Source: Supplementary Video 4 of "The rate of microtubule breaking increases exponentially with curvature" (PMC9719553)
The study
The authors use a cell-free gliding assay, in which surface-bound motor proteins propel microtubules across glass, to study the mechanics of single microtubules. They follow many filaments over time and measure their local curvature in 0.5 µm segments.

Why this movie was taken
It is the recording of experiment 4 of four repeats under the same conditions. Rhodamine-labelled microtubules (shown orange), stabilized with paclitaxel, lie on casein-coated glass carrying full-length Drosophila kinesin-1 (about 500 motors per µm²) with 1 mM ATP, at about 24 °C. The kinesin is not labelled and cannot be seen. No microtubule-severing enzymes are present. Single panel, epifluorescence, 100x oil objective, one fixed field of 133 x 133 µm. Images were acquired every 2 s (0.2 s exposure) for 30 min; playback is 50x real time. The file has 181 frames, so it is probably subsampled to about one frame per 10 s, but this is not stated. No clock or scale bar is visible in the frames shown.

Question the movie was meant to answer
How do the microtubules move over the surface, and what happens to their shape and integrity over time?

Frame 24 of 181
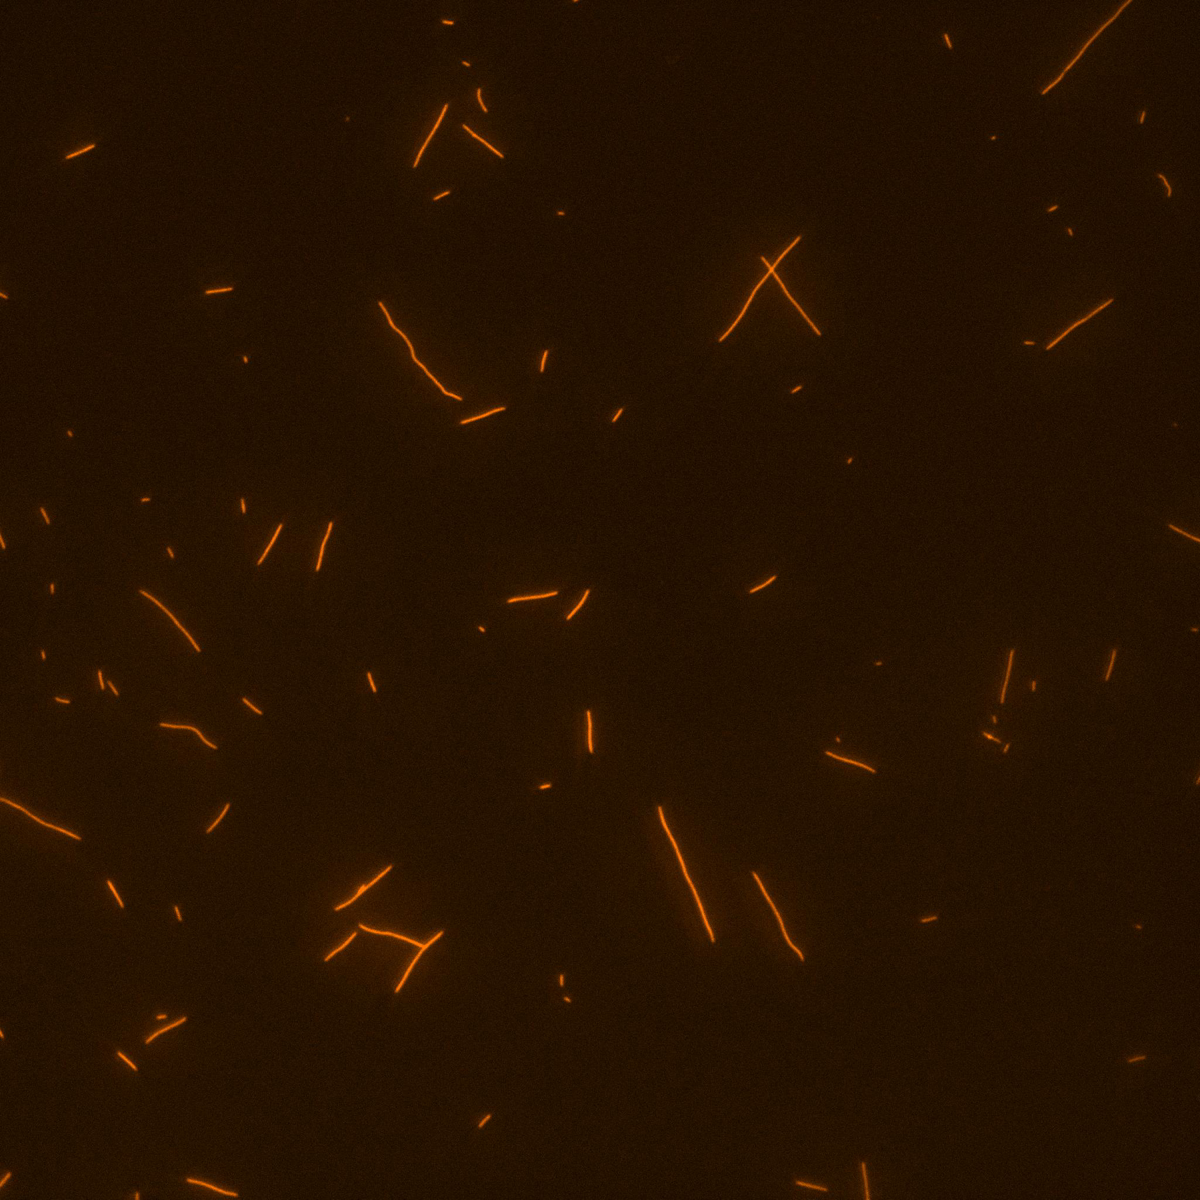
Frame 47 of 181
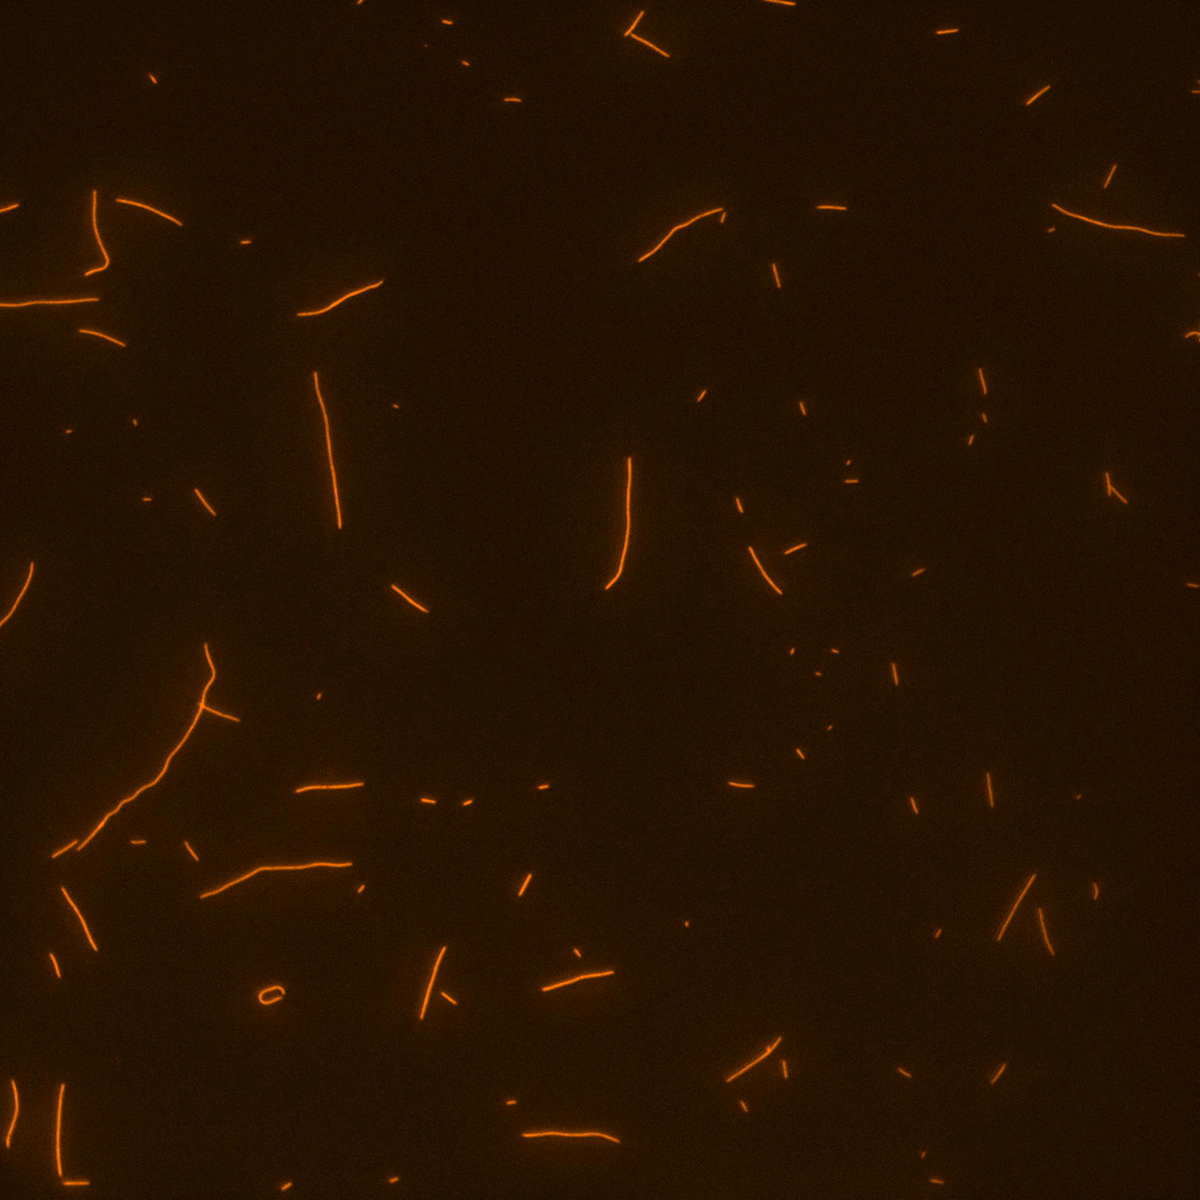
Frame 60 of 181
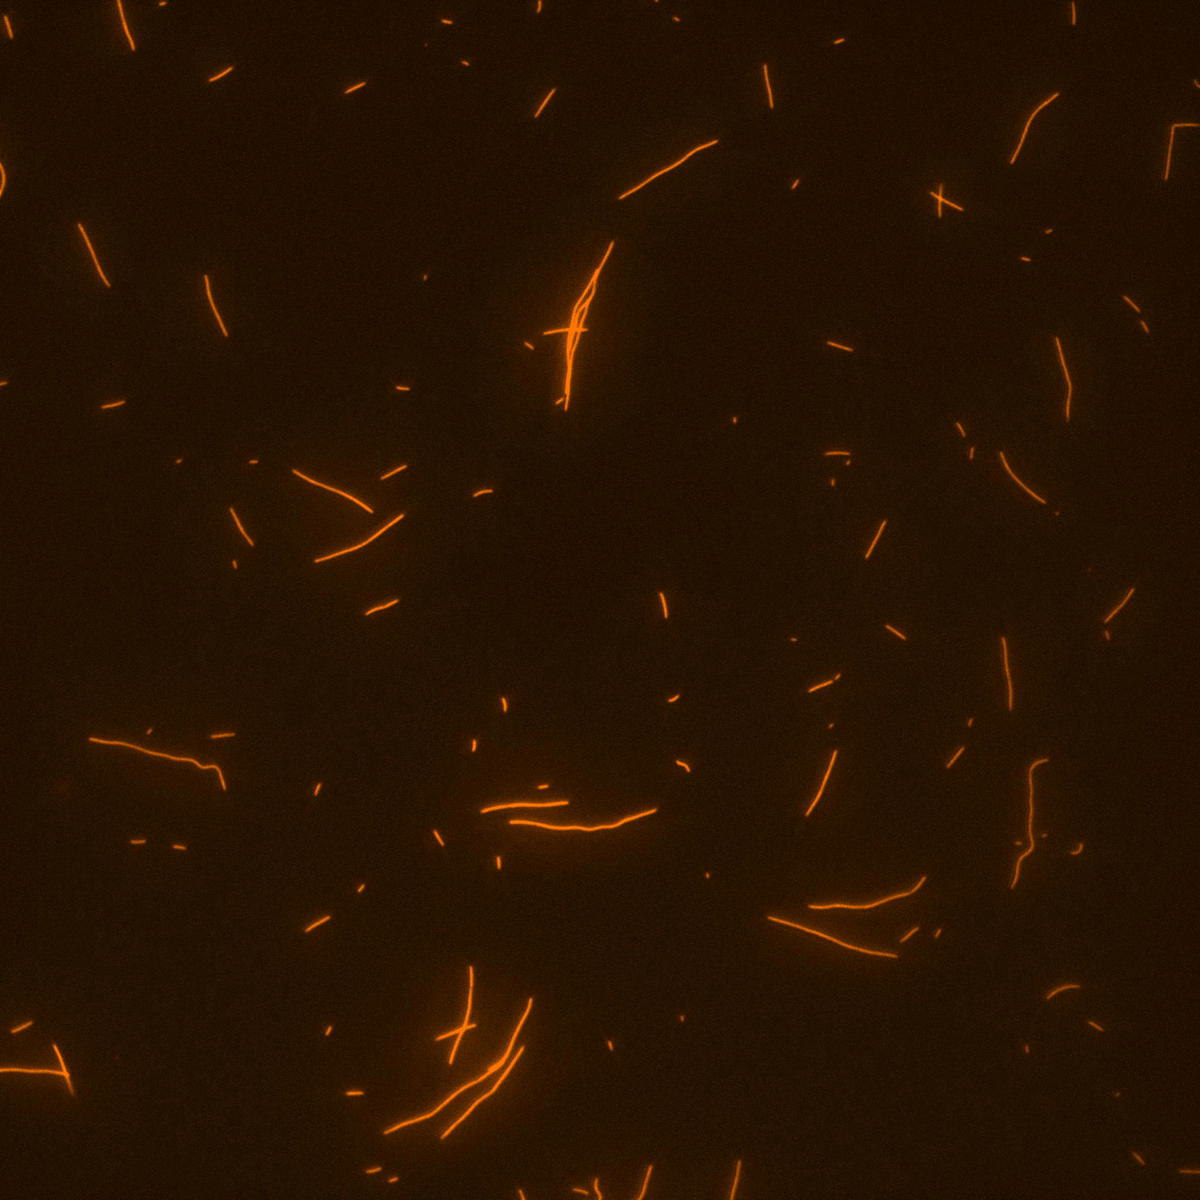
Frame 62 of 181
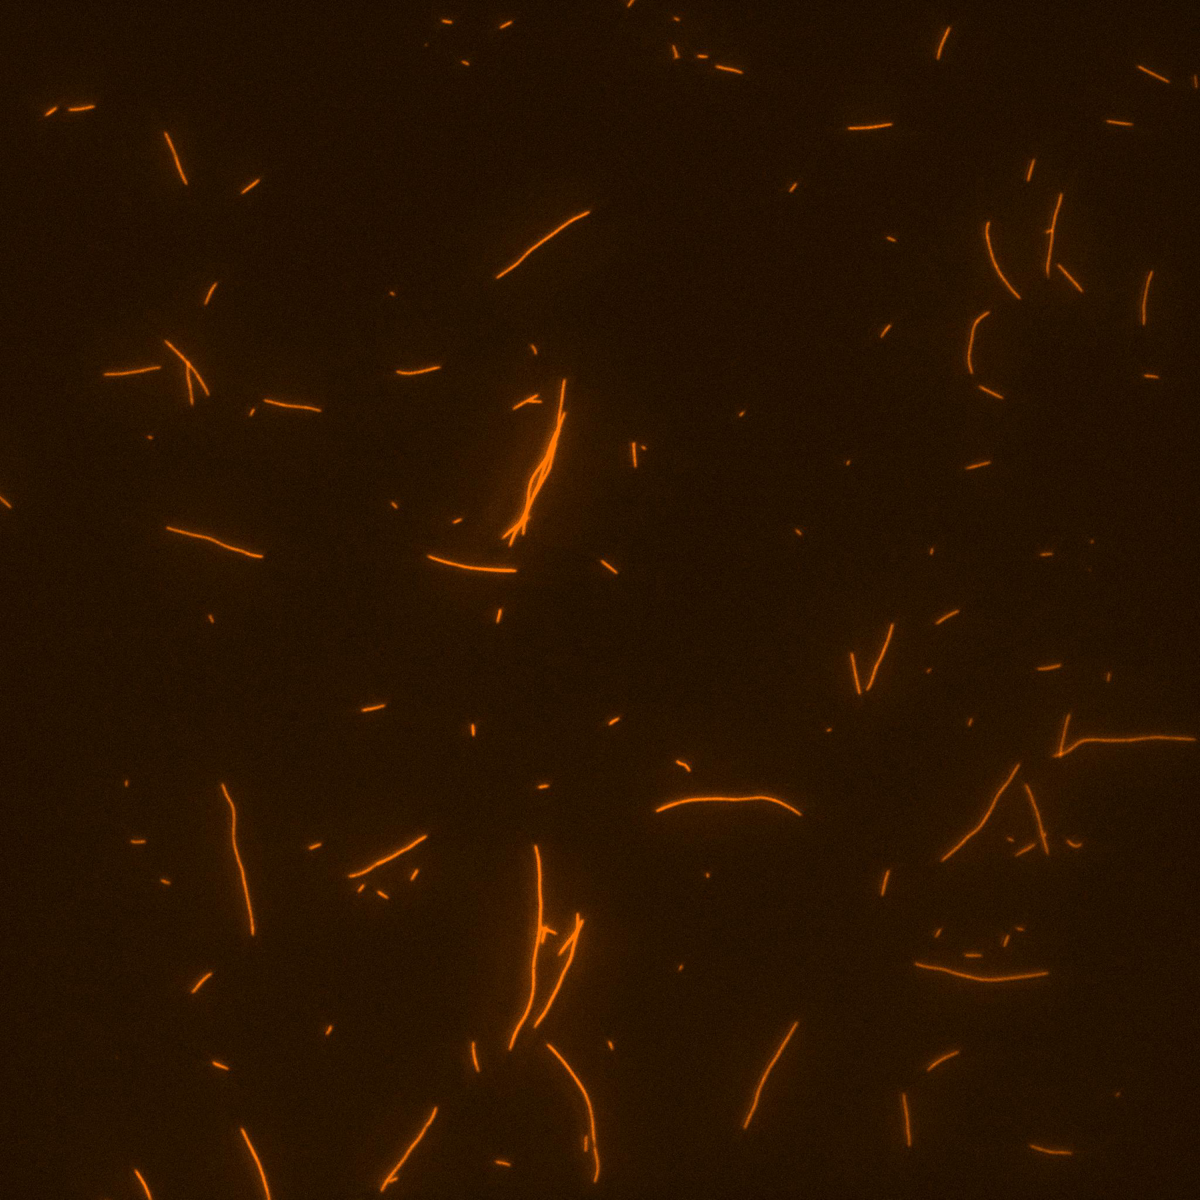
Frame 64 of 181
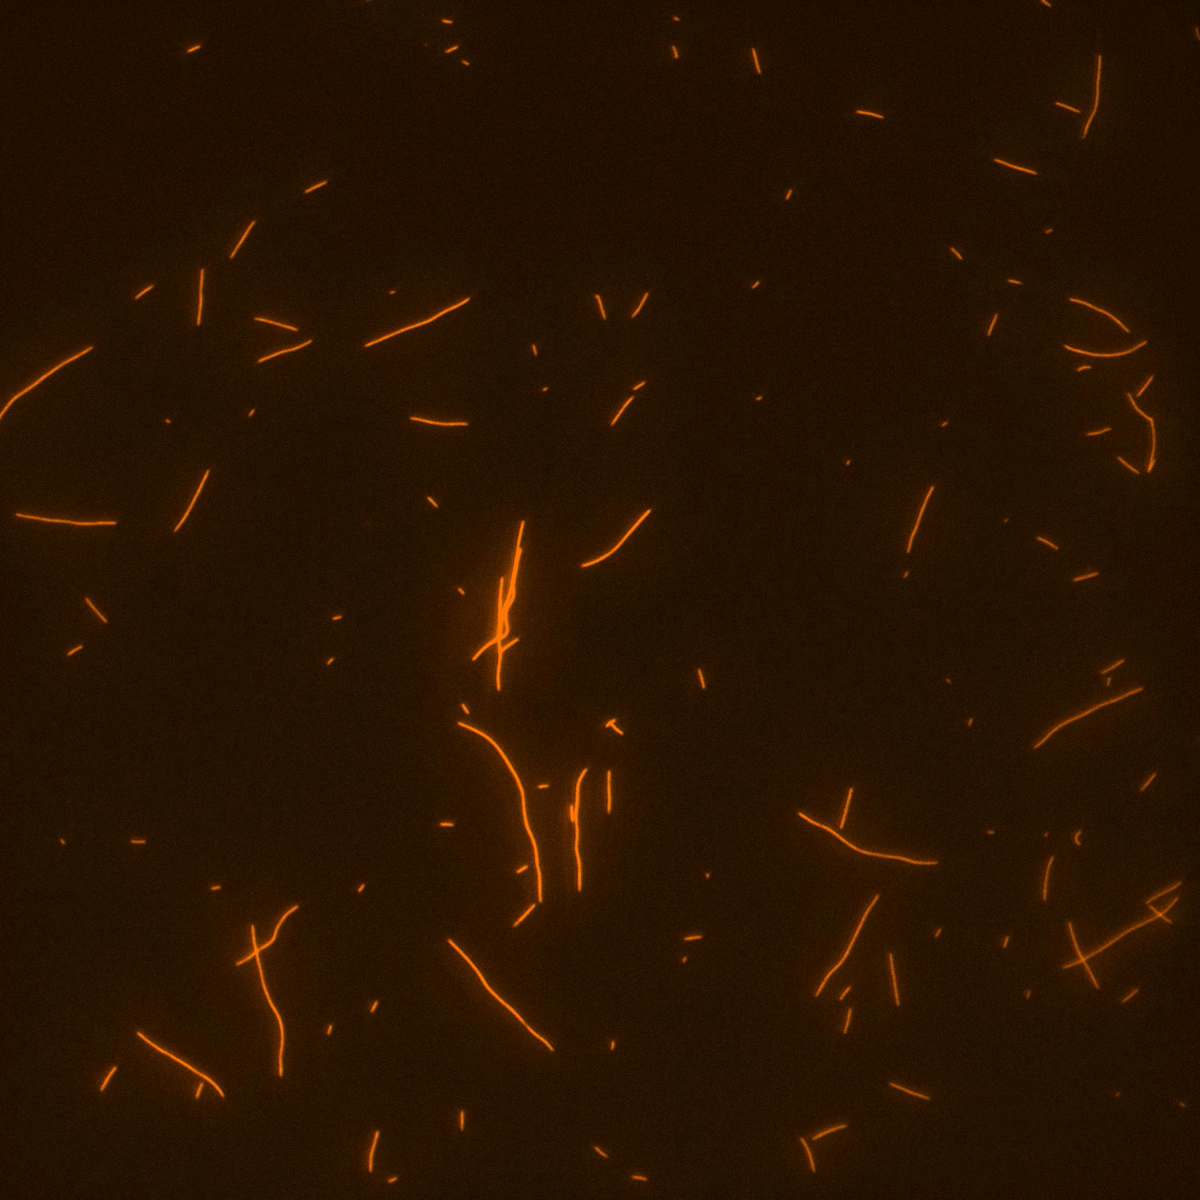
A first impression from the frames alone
Motor-driven filaments break without severing enzymes, where they are sharply hooked; breaking may depend steeply on curvature. The notes record four filaments that are caught, bend sharply, and one sample later appear as a stub at the held end plus a free piece, with lengths and signals roughly adding up. Freely gliding filaments of 20-43 µm show no break over minutes despite having far more lattice exposed to the motors. Lattice length and time under load therefore do not decide where breaks fall; the rare sharply bent segments do. Inference: the breaking rate per length may rise very steeply with curvature, perhaps exponentially, as expected if bending energy lowers a barrier to lattice rupture. This is not a fixed curvature threshold. Four events cannot give the form of the law.

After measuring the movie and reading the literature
Sharply bent, caught microtubules snap without cutting enzymes
Microtubules pushed by surface motors snap far more often when sharply bent, usually after the tip gets stuck, and this is exactly what the source paper reports, including in its title.

What I could not establish comes first. These 10 s frames do not fix the form of the rate law, do not cleanly separate a stuck tip from a bend, and do not test the reader's claim about long filaments.

Kinesin motors on glass push stabilised microtubules forward. When a tip catches, the motors behind keep pushing, the filament buckles, and it can snap. All four listed events are in the pixels, with two locations swapped: in 4 of 4 a bent filament gives way to a stub that stays put. Signal is 90-99% recovered in the 3 testable events, but in one the pieces measure longer than the hook (37 against 28 px), one filament is only mildly bent, and one hook was elsewhere a frame earlier.

Across four movies, object number rises and mean length falls in all; total length falls in three and rises in one. That favours fragmentation over net landing.

I then counted stubs against peak curvature one frame earlier. Above 0.7 per µm, 27 of 1,291 filament-frames gave break-like events (control 0); below, 40 of 18,605 (control 17). The direction holds in 4 of 4 movies, weakest in video 1 (p=0.02). The straightest bin is no higher than its control, 15 against 14. Hits were not each checked by eye, and many raw stub detections are short pivoting filaments.

Three measurements did not help the reader. Exponential, linear and quadratic rises fit about equally. Filaments of 20-45 µm gave 0 of 88, too few to mean anything, and bent ones of 8-15 µm gave 0 of 169. Only 9 of 27 bent events had an end detectably held one frame before, though most pinned filaments break within 5 s.

The source paper, PMC9719553, already reports this with 2 s frames. Its title gives the exponential dependence; the abstract says severing enzymes are not required; Fig. 1 shows pinned breaks, Fig. 5 the rate law and Fig. 6 a strained-bond model. It argues against a specific threshold and reports tests of length, time and aging.

It also narrows the reader's inference. High curvature alone rarely breaks a filament; pinning raises the overall rate about 3000-fold, and most pinned breaks fall near the stuck tip. Cause and mechanism here are inference: neither motor nor obstacle is visible.

Later work on kinesin-driven buckling also finds breaks at high curvature. The events are real, the central idea is the paper's own, and nothing substantive is left as new.

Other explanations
1. Stubs landed from solution (about 3% for the four events). For: 10 s gaps; total length rises in video 1 (159->189 µm). Against: the stub appears where the hook was in 4 of 4, signal is recovered in 3 of 3 testable, total length falls in 3 of 4 movies.
2. Crossings, or short pinned microtubules that pivot, read as breaks. True of many automated hits and of the frame 7 chevron at (375,685), but not of the four isolated hooks. Some of the 67 break-like hits in a check may also be such errors; they were not each checked by eye.
3. Pinning is the cause and curvature only marks pinned filaments. Partly right. Bent with an end held 9/239, without 18/1052; straight with an end held 3/1074, control 1. The paper finds a large pinning effect and a curvature dependence within pinned filaments.
4. Photodamage. Not tested by me. The paper argues against it: most pinned microtubules break within 5 s of pinning, gliding ones average 180 s in view.
5. Pre-existing defects or aging. Not tested by me. The paper finds no effect of recent bending or of first against second half.

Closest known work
PMC9719553 (opened): the source paper. Same movies, same kind of event, same claim, already analysed with the 2 s frames and 0.5 µm segments the reader asks for. It differs by treating pinned and smoothly gliding filaments separately. Nothing substantive is left as new.
PMC13159159 (opened, passages): kinesin-induced buckling breaks microtubules, typically at high local curvature; about self-repair; later work.
PMC7611741 (opened, passages): motors break GDP-lattice microtubules, sometimes on buckling or encounters; no curvature rate law in the passages read.
PMC5175155 (opened, passages): kinesin splits gliding microtubules lengthwise and mentions reported fracture; not curvature-dependent breaking.
PMC4657045 (search result only, not opened): buckling of microtubules on an elastic medium.
Odde et al. and Kabir et al. are known only through the source paper's introduction: breaking at about 1.5 /µm in fibroblasts, and breaking that rises with imposed curvature.

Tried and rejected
The first search for the frame 7-8 event on the left found only crossings and a bent filament that straightened whole; the reader's two locations are swapped. Raw stub counts rejected as break counts after the galleries. A check gave no output; rerun as a check. Rate-law fits could not decide between exponential, linear and quadratic. Long-filament claim: 0/88 at 20-45 µm, but at the all-length rate of roughly 0.3% well under one event is expected, so it is uninformative; straight filaments of 8-15 µm gave 7/2128 (control 4), and bent ones of 8-15 µm 0/169, which goes against a curvature effect in that length class or reflects missed detections. Held-end proxy too weak at 10 s to separate pinning from curvature.

